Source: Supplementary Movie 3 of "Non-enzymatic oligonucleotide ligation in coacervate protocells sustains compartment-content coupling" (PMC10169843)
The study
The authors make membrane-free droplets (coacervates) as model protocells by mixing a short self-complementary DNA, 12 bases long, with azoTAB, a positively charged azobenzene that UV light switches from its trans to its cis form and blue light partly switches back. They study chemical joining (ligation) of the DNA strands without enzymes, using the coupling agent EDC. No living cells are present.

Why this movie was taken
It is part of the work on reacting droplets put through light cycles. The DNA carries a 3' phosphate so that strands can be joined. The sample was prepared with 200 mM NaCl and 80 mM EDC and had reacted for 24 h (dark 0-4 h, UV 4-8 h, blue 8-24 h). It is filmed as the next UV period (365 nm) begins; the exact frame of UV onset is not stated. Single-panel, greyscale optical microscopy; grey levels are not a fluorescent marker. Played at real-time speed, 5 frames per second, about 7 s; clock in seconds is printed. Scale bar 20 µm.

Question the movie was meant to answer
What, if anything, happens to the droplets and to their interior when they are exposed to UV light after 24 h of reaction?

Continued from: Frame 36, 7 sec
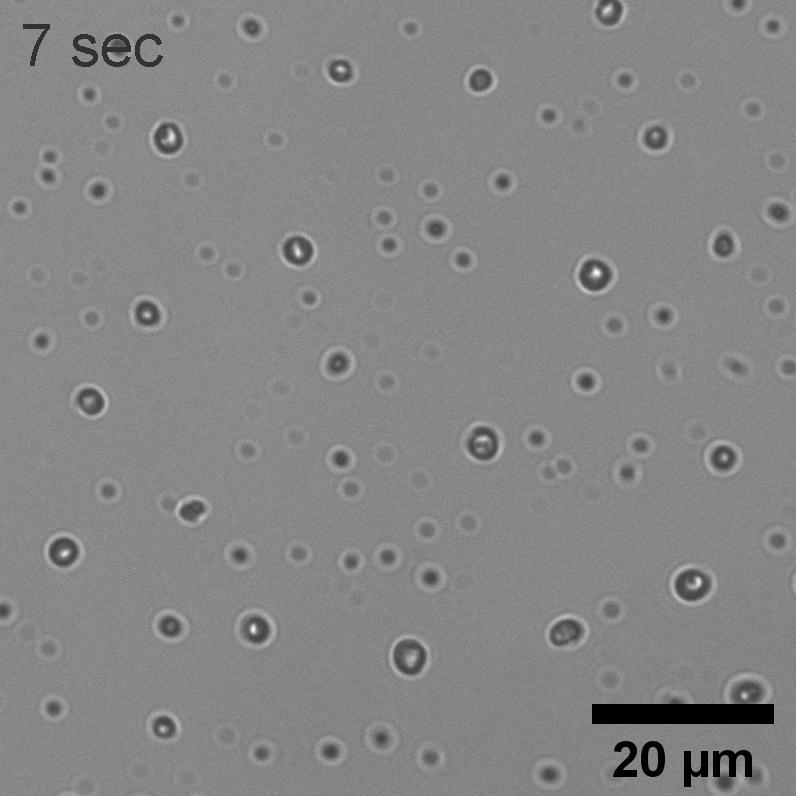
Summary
The droplets are dense liquids in which cationic azoTAB condenses short DNA strands. Trans-azoTAB holds DNA well; UV makes the cis form, which generally binds it more weakly. At 0 sec the droplets are intact, up to about 9 µm across, and many contain off-centre inclusions. The movie's legend identifies multiphase droplets, liquid-crystal (LC) domains inside an isotropic liquid (ISO). During the 1 sec clock interval the field darkens and the ISO phase destabilises within a fifth of a second, almost certainly because UV begins. Outer material fades around dense cores, small droplets shrink quickly, and two touching pairs appear to fuse. By 2 sec most shells are gone, leaving LC cores of about 3-4 µm, so roughly 90% of the volume has been lost if nearly spherical. Over 3-5 sec remaining pale rim material disappears, some cores become rounder, and several small droplets turn pale and ring-like. From 4 to 7 sec most of these become dense again one by one, while the large cores hold steady. Longer, ligated DNA with more charges per chain probably keeps the cores condensed, but strand length is not visible.

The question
UV exposure partly dissolves the reacted droplets: the outer ISO phase is lost and the inner LC domains persist as free cores. The 0 sec frame shows intact droplets, the later 1 sec frames show cores inside fading shells, 2 sec shows isolated cores, and 5-7 sec shows that the large cores survive. In the authors' movie of azoTAB/DNA droplets without reaction, UV removes everything within about half a second, so the reaction is the likely source of survival. That sample's salt and EDC content are not stated, so it is not a fully matched control. In a 28 h sample, their blue-light movie shows ISO liquid regrowing around similar cores within seconds to tens of seconds. The movie answers what happens clearly, but why only partly: UV onset is not marked, overall brightness falls during the response, so I rely on size and structure rather than grey level, and composition, strand length and molecular alignment are not measured.

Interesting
First, the inclusions at 0 sec mark where most cores later remain, and the clearest was already about 3 µm across. The LC domains thus mostly existed before UV, which exposes rather than creates them. Some droplets that looked uniform also leave cores, so UV may concentrate further resistant material, or their domains were too faint to see. I am confident of the match, less so of the cause. Labelled long and short strands, imaged before UV under crossed polarisers, would test this.

Second, about five small remnants look dense around 2 sec, pale and ring-like at 3-5 sec, and dense again by 7 sec, each on its own schedule, while neighbours stay constant. Their outer size changes by only about 10-20%, so the change is mainly inside. A transient vacuole or a second demixing step would fit; focus drift of the whole field is unlikely, but individual movement in depth is possible. Confidence is moderate; fast confocal imaging would help.

Third, a notched core and a lumpy one relax hardly or only slowly by 7 sec, although shells vanished within about a second. In DNA-peptide condensates, LC order slows the DNA strands dramatically (PMC13034049), so the cores may be much more viscous than the ISO phase, though surface pinning could hold the shape. Bright spots in the cores may only be light focused by a dense body. Confidence is low to moderate; FRAP on non-adhesive surfaces would test it.

